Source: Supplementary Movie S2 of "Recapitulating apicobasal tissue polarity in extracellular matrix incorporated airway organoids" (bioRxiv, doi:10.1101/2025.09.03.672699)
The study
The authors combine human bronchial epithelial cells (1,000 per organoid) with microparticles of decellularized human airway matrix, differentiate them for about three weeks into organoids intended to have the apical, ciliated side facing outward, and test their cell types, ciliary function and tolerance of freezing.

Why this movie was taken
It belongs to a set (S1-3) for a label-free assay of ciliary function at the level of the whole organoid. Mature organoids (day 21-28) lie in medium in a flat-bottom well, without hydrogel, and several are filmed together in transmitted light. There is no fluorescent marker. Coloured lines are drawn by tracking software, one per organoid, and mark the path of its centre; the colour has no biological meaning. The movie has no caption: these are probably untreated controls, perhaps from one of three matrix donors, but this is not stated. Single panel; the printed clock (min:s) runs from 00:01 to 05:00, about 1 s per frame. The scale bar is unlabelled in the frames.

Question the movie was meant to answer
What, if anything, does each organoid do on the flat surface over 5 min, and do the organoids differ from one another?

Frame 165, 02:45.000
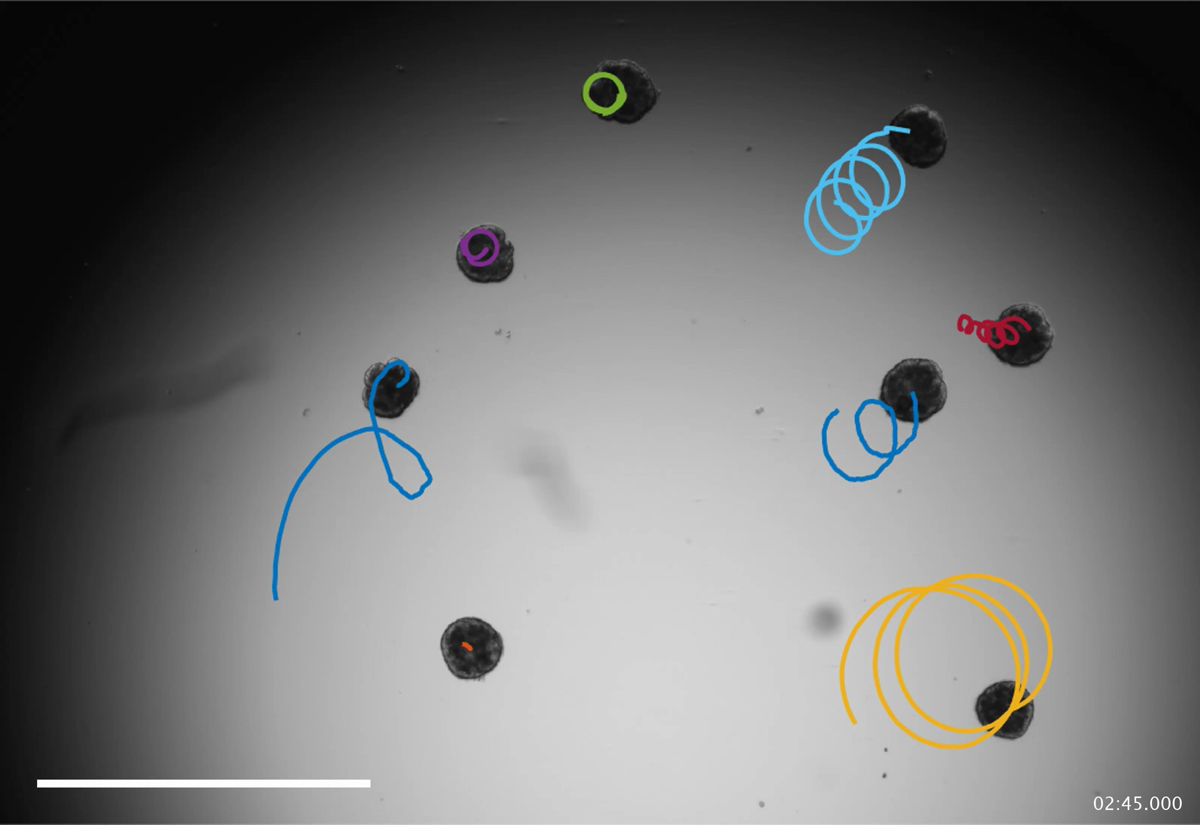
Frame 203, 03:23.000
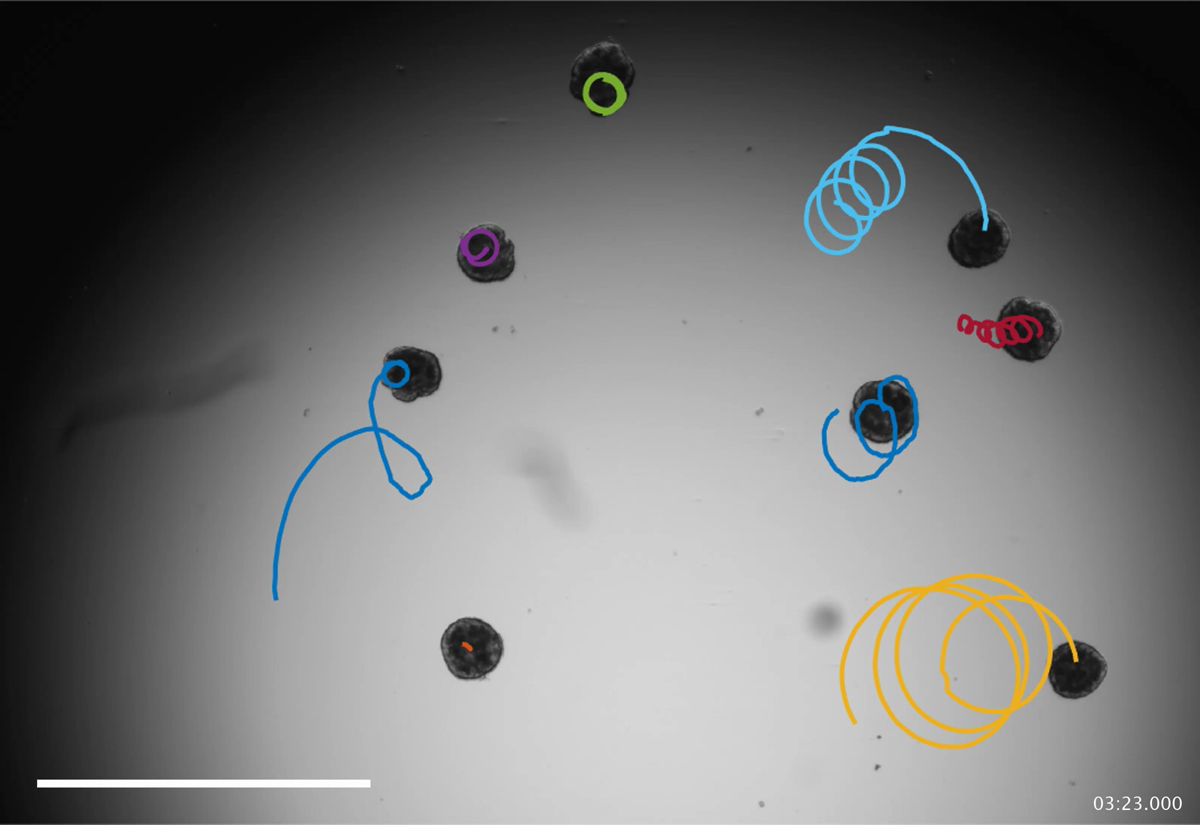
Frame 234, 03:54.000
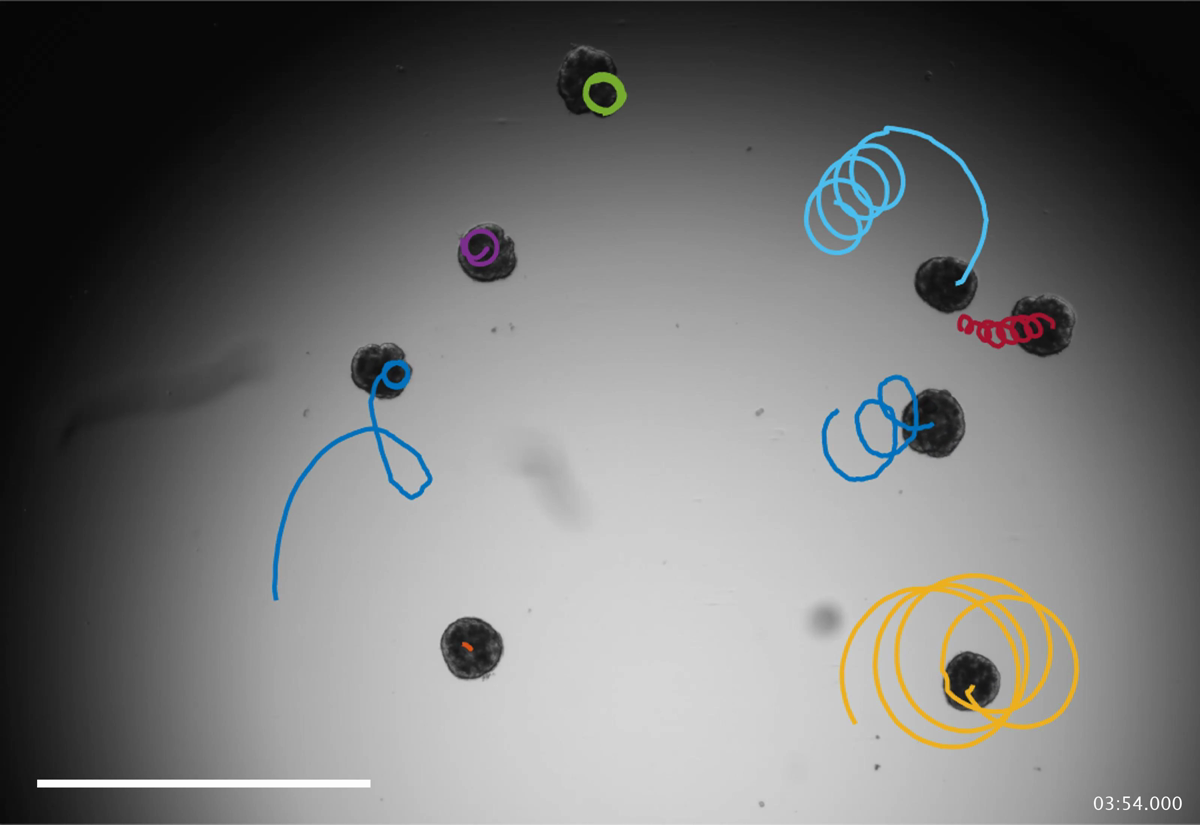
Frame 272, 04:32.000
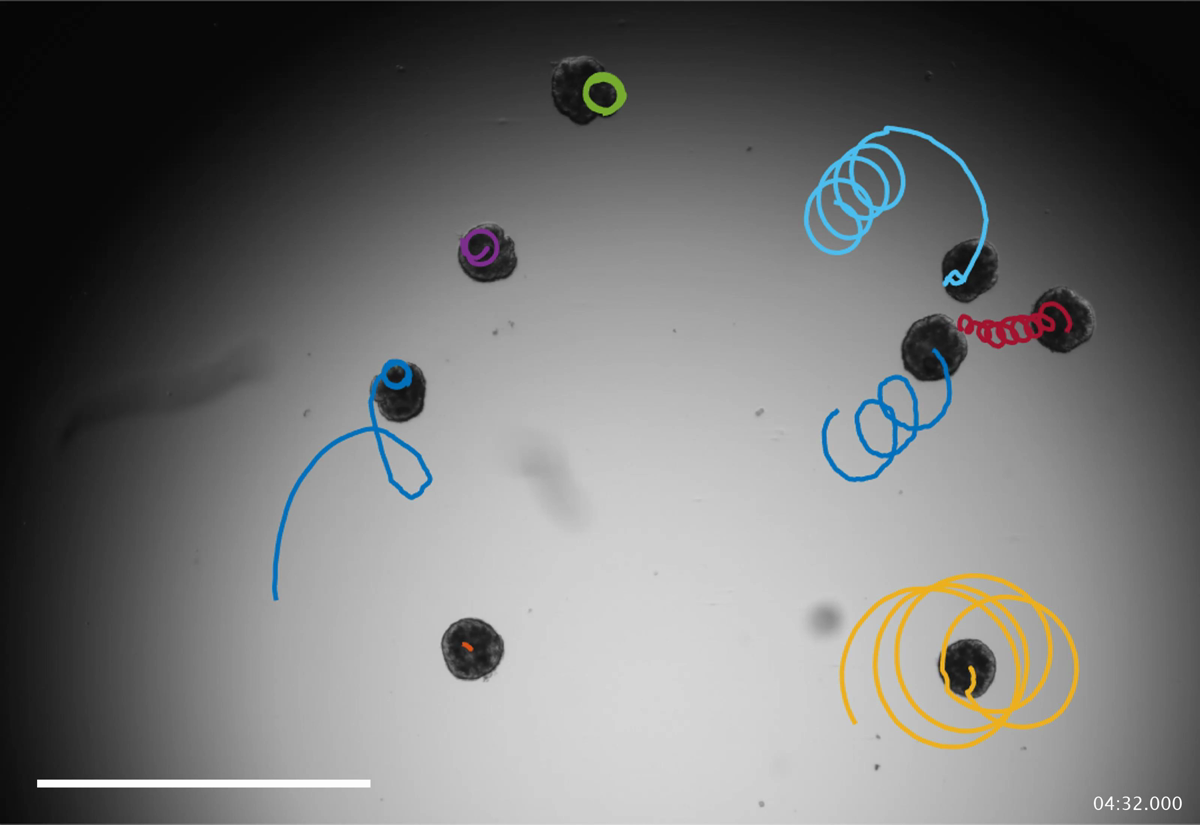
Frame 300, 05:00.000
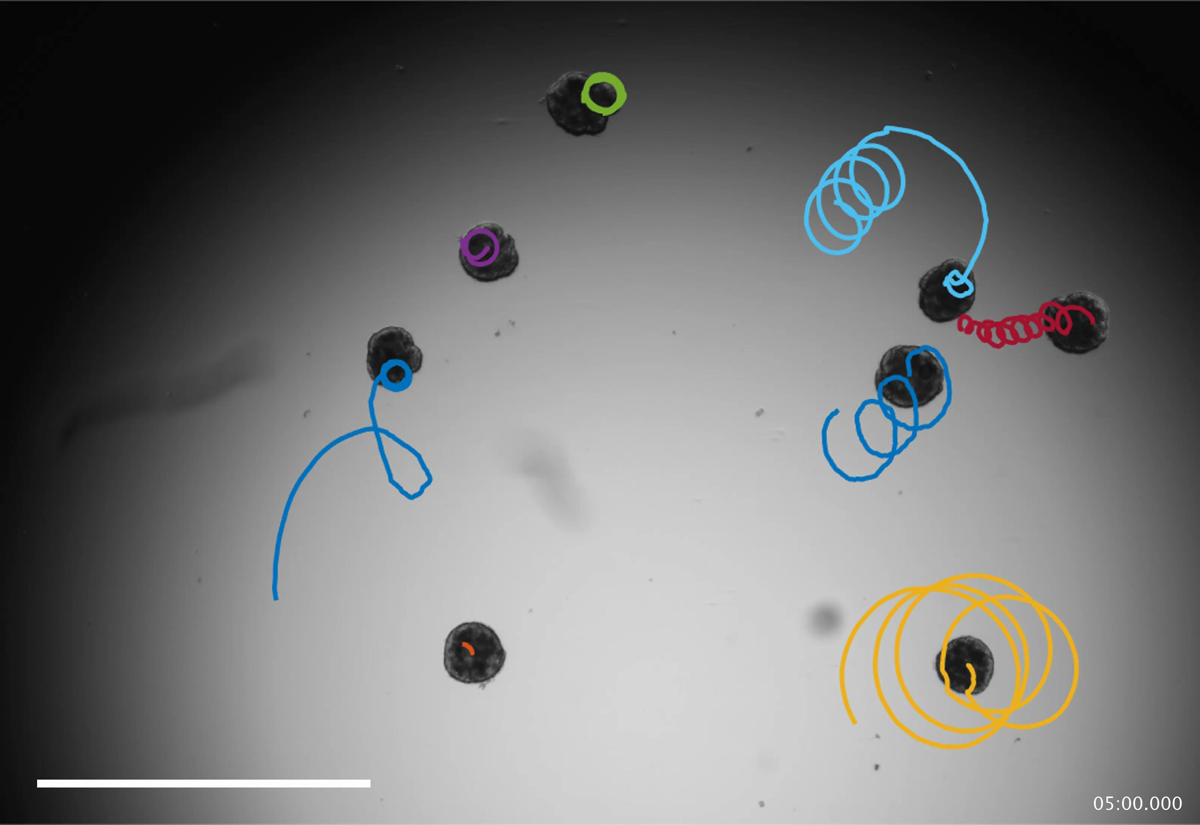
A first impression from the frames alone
The stopped organoid seems to swing about the speck as a tethered pivot, so its reversed turning need not mean reversed cilia. Seen: after about 03:44 the body turns counterclockwise, against its earlier sense. Its centre creeps along a short arc from the lower right to the upper right of where the speck was last visible (frame 188). By eye the centre stays about 0.7 body radius from that point and moves round it by roughly 60-70 degrees, close to the noted body pivot of almost a quarter-turn. Established: when a body is held off-centre, its thrust acts through a lever arm and adds a torque about the attachment. Inference: unchanged thrust through an eccentric anchor could reverse the rotation and give the small creep. This links the speck, the stall, the creep and the reversal, which the notes treat partly separately. The earlier jog over the same speck could be a failed attachment. If right, a held organoid could act as a force gauge for ciliary thrust.

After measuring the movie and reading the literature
Snagged airway organoid pivots backwards about a speck
In one movie, one cilia-driven airway organoid that had been circling clockwise stopped on a speck on the dish and swung slowly counterclockwise about it, as expected if it was held off-centre; whether its cilia kept pushing or a stretched sticky strand swung it was not tested.

What is not shown comes first. The cilia are not resolved, the organoid was never freed, and the stiffness of any attachment is unknown. That its thrust stayed the same is inference, and the simplest version of that idea fails one prediction.

Airway organoids with outward cilia circle because their net thrust is fixed in the body and off balance. The fastest organoid here turns clockwise at about 5-8 deg/s for over three minutes. On its second meeting with a speck on the floor it stops within about two seconds. It then turns counterclockwise by 92 degrees, while a static organoid shows about 1 degree. The unmoving point lies 1.5 px from where the speck was last seen, on a body of radius 29 px: 0.5 px early and 2.4 px late. The centre swings through about 85 degrees on an arm of 0.53 radius. So the first reader's pivot is confirmed, in one organoid and one event, with different numbers.

Reversed cilia are not required. From the heading just before arrest, thrust about the pin should turn the body counterclockwise. In movie S1 another organoid changes from a wide arc to tight, faster turning about a steady point, where the same calculation gives clockwise, as seen. Signs agree in two of two events, but no speck is visible in S1, and it was turning clockwise already.

Several results oppose the simple account. Steady thrust on a body-fixed pin should give steady turning, but the rate falls about sixfold. Drag fitted in S1 predicts 10.6 deg/s where 2.9 is seen, and bulk-sphere drag predicts no reversal. The first meeting with the speck slowed and twisted the organoid but was not a pivot on it. Of three arrests measured, only this one reverses lastingly: a second organoid in this movie winds down in its own sense, and the S1 organoid rebounds briefly and then drifts the old way. A search for more arrests failed its control, so no frequency can be given.

Persisting thrust against a growing restraint is my best account (about 0.6); recoil of a stretched strand remains possible (about 0.25).

The paper's motility figures (5 and 6) and the text passages read give trajectories and mean speed, without pivot or body angle. The nearest opened work is transient tethering of sperm (PMC4354980). By inference, a snag lowers mean speed and could pass for weak cilia. Fast imaging of a held organoid, then its release, would decide the cause.

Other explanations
(1) Elastic recoil of a strand stretched or twisted at arrest, thrust not needed: about 0.25 as main drive. For: decaying exponential, possible speck recoil, brief rebound of about 10 deg in S1. Against: 92 deg is large for a 1-2 s stop, but compliance is unknown. Not excluded.
(2) Changed ciliary beat: about 0.08. Not imaged; unnecessary for the sign, and would have to begin on reaching the speck.
(3) Spontaneous change of gait: about 0.04. A steady circler also has a fixed rotation centre, so that alone proves nothing; coincidence with the speck and the speed collapse argue against it in S2. In S1, without a speck, it is less firmly excluded.
(4) Tracking, overlay or compression artefact: about 0.02. Line masked, turn visible by eye, two trackers agree in sense and course, static organoid does not turn (its centre estimate did shift 4.5 px vertically, so absolute centre from that control is less reliable than angle).
(5) Flow or collision: about 0.01. No neighbour touches it in the frames seen; the control blob is fixed.

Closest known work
Nearest opened: PMC4354980 (passages), mouse sperm that tether transiently to surfaces; tethered spinning and free circling direction follow head orientation, and release changes the path. Same: transient attachment alters path without a change of beat frequency. Left as new: a multiciliated human organoid, a visible speck at the pivot, and spin opposite to its free circling; one event.
PMC10811512 (opened, passages): Anthrobots, human airway spheroids that circle; rare changes of movement type put down mostly to collisions. No snag pivot in the passages read.
PMC13507971 (opened, passages): same group's protocol; Tween-20 used against adhesion to tube walls in washes. No pivot in the passages read.
PMC9356180: earlier rotating apical-out organoids; could not be opened, so not compared.

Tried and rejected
First trackers failed (a check took the dark corner; a check ran out of memory). Wide-window speck tracking after frame 180 caught the yellow line and was redone. Registration failed at frame 188 and is poor at 217-218 (ncc 0.82-0.86), so heading was taken after them. Drag from S1 failed to predict the S2 rate. Constant-rate pivot rejected. The movie-wide arrest search failed its control and is not used for counts. S2 cyan keeps its CW sense through its kink (about -2.9 to -2 deg/s, speeding up; ncc falls to 0.82 late) and is not an arrest or reversal. S2 left blue, S1 green and S5 organoids, and the S4 kinked track, were not measured.

